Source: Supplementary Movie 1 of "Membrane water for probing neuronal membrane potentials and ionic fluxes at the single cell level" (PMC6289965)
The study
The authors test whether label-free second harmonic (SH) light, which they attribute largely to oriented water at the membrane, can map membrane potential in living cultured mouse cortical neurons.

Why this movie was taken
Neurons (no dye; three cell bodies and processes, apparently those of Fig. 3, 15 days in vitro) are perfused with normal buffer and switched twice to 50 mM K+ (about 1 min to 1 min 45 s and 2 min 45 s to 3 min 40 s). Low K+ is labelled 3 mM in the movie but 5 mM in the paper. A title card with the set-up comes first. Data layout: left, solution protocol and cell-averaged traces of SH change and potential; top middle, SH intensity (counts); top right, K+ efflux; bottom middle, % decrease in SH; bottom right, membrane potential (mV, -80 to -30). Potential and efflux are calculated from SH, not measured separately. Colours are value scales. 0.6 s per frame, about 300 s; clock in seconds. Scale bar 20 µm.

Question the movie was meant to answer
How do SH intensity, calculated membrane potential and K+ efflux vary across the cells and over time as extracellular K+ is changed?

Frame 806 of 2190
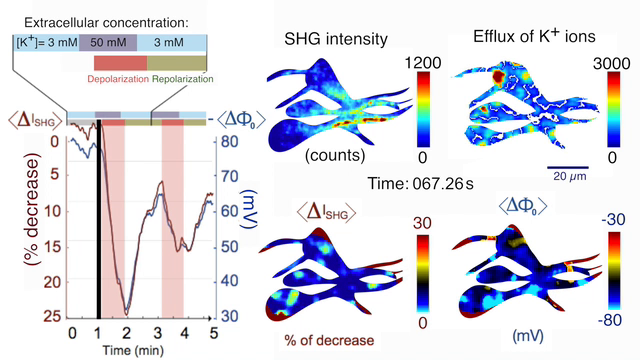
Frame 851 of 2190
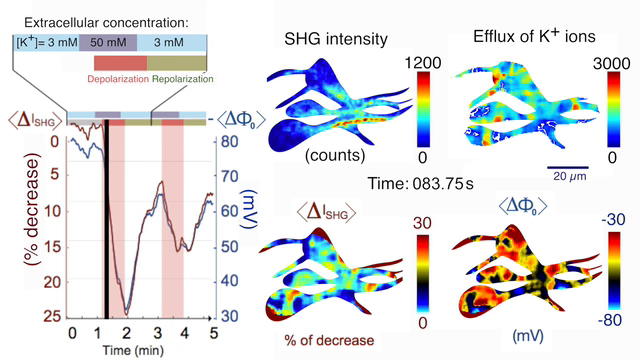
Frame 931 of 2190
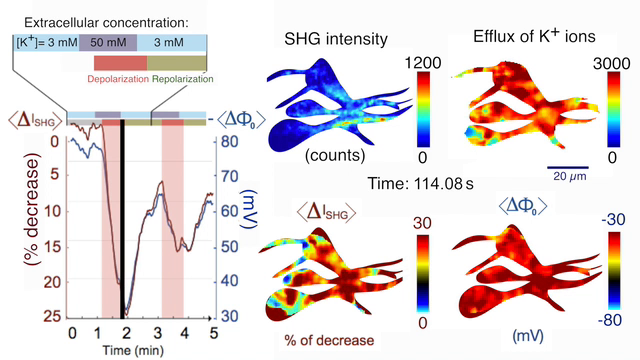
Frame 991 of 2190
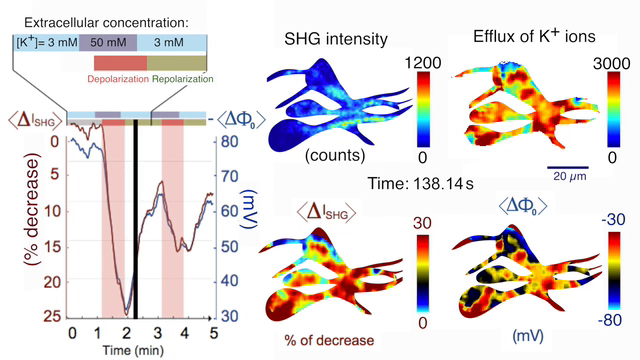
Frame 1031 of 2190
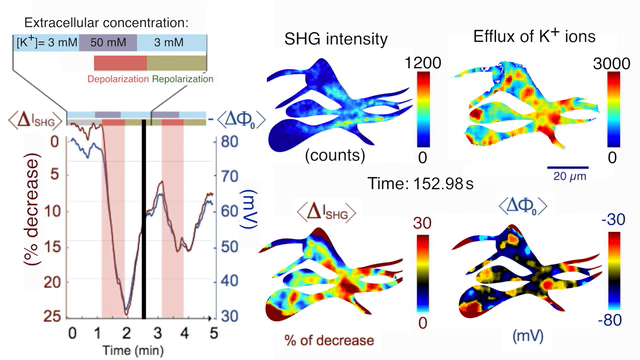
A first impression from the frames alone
The junction changes from among the most negative sites before K+ to a recurrent depolarised site afterwards. Frames: before K+ much of the junction reads near -80 to -70 mV. After the first challenge a focus at its process side returns at nearly the same place at about 150, 169, 185-189, 207, 264, 276 and 300 s, reaching about -35 mV while nearby soma is near -65 mV. SH along these processes ends about 18% below the first minute. Return to one site argues against purely random wandering noise. Inference: a history-dependent loss of SH or a lasting local conductance. Established: aligned microtubules generate SH and high Ca2+ can destabilise microtubules, so K+-driven Ca2+ entry could lower SH there without a voltage change. Residual K+ between crowded processes or focal drift are alternatives.

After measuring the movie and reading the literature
Slow-to-recover nerve-process "hot spot" is weak in raw light
After a pulse of high potassium, the movie's calculated voltage map keeps one spot where nerve processes meet looking active, but the displayed light barely singles that spot out, and two neighbouring lower-right processes, in this one recording, lose light that they do not regain within five minutes, for reasons that cannot be told.

This is one recording without a no-K+ control, refocusing or a second movie, so no cause can be established.

The first reader saw that a place where several processes meet is among the most negative parts of these neurons before high K+ and afterwards keeps reappearing as a depolarised spot. In the calculated voltage map this is true. The spot goes from about -78 to about -40 mV and is in the top 10% of bright pixels in 13 of 16 later windows. It is persistent with two dips rather than recurrent, and one of four persistent sites.

The support weakens on checking. Before K+, 81% of the spot sits at the bottom of the colour scale, and the calibration assumes the same steady potential everywhere. Voltage here is computed from second harmonic light, yet in the displayed light the spot is in the top 10% in 0 of 16 windows; its excess loss is 3-5 points. Recalculating voltage from that light puts the spot near the rest of the cells. In the other direction, the % change map does show it, in 11 of 16 windows, and panels are offset by up to 20 s, so hidden processing could hide a real focus.

The suggested 18% light loss is field-wide. What does stand out in the light is two adjoining lower-right regions of 11 measured: a bright fibre distal to the spot (0.69 of baseline at 190-215 s) and a dim side branch (0.55), while the other nine reach 0.82-0.95. The fibre is below 15 of 15 non-overlapping bright parcels. It did not fade before K+ and small realignments do not rescue it. But the % change panel shows a smaller loss there, and a bright and a dim neighbour failing together suits tilt, swelling or defocus as well as structural change. The authors report K+ swelling in another culture; microtubule drugs lower neuronal SH. The SH texture does not return to its starting pattern.

The nearest paper is the source itself, which plots the spot at 147 s in Fig. 3d-e and states that neurites are more positive during recovery and that SH recovery is incomplete; a reviewer raised the missing return to baseline. Persistence to 300 s and the lower-right light loss were not found there or in the passages read elsewhere. The useful result is a caution about reading local features of these maps as voltage.

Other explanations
1. Swelling, defocus, tilt or slight movement, about 20%. For: both non-recovering regions lie together at the lower right, one bright and one dim; a 0.25-0.5 px lateral offset (about 0.1-0.25 um) appears at K+ and stays; the supplement shows K+ swelling with recovery after 10 min of washout in another culture. Against: upper processes recover more (0.82), fibre width is unchanged at x 104-122, and realignment by up to 2 px does not restore the fibre. Axial movement cannot be tested.

2. Lasting structural (for example microtubule) SH loss, about 10% as the main cause of the focus. For: the bright fibre ends about 28% down; colchicine and nocodazole lower neuronal SH. Against: the focus recovers to 0.88 in SH; the loss is distal, where voltage reads -57 to -60 mV; the dim side branch loses more than the bright fibre; the % change panel shows only 15-20% for the fibre, less than SH gives. No Ca2+, taxol or polarisation data.

3. True lasting local depolarisation or conductance, about 3%. For: the authors assign fluctuations to channel distribution or activity. Against: recomputed voltage puts the focus near the field; minutes-long 25 mV steps over a few um conflict with electrotonic spread (established knowledge).

4. Residual K+ between processes, about 2%: the junction centre, in the same crowd, recovers.

5. Independent frame noise: rejected for the calculated map.

6. Bleaching or steady laser damage: no decline before K+; later damage not excluded.

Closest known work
PMC6289965 (source, opened, nearest): same cells, same spot in Fig. 3d-e, neurites more positive in recovery. Left as new: persistence to 300 s, weak match to displayed SH, and lower-right SH non-recovery, all from one recording.
PMC6684603 (passages opened): neuronal SH from microtubules falls with colchicine or nocodazole; a structural route, but drugs rather than K+.
PMC9814626 (passages opened): transient SH water domains on lipid bilayers; same method, no cells.
PMC13507475 (passages opened): says all charged interfaces displayed potential fluctuations and cites the neuron maps; no regional recovery analysis in the passages read.
PMC9995455 (passages opened): review; matches were reference entries only, including Nuriya & Yasui 2010 and Stoothoff 2008, neither opened.
PMC7711227 (passages opened): K+ depolarisation methods; nothing on SH in the passages read.
PMC11273352 (title and abstract only): SH potential fluctuations in lipid membranes.

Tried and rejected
Random wandering noise: rejected for the calculated map by pattern correlation over 120 s. Lateral drift: the search recovers an imposed 1 px shift (found -1, 0.75), finds 0.25-0.5 px in the data, and realignment by up to 2 px leaves the fibre at 0.71-0.72. Blur: width unchanged at x 104-122, though peaks and widths change nearer the focus. Bleaching before K+: none. Choice of baseline: fibre recovery is 0.67-0.73 for three baselines, but its baseline itself rises in the first 30 s. Overlapping comparison regions were replaced by 15 non-overlapping parcels, limited to bright pixels. Colour limits: the -80 floor hides pre-K+ values; the 1200-count ceiling touches about 15% of fibre-core samples at baseline, which would understate the loss. The % change map does not use its printed bar and was decoded again with the SH scale. Allowing for the panel offset did not rescue the match. The idea that only the brightest fibre fails to recover was dropped: the dim side branch fails too.

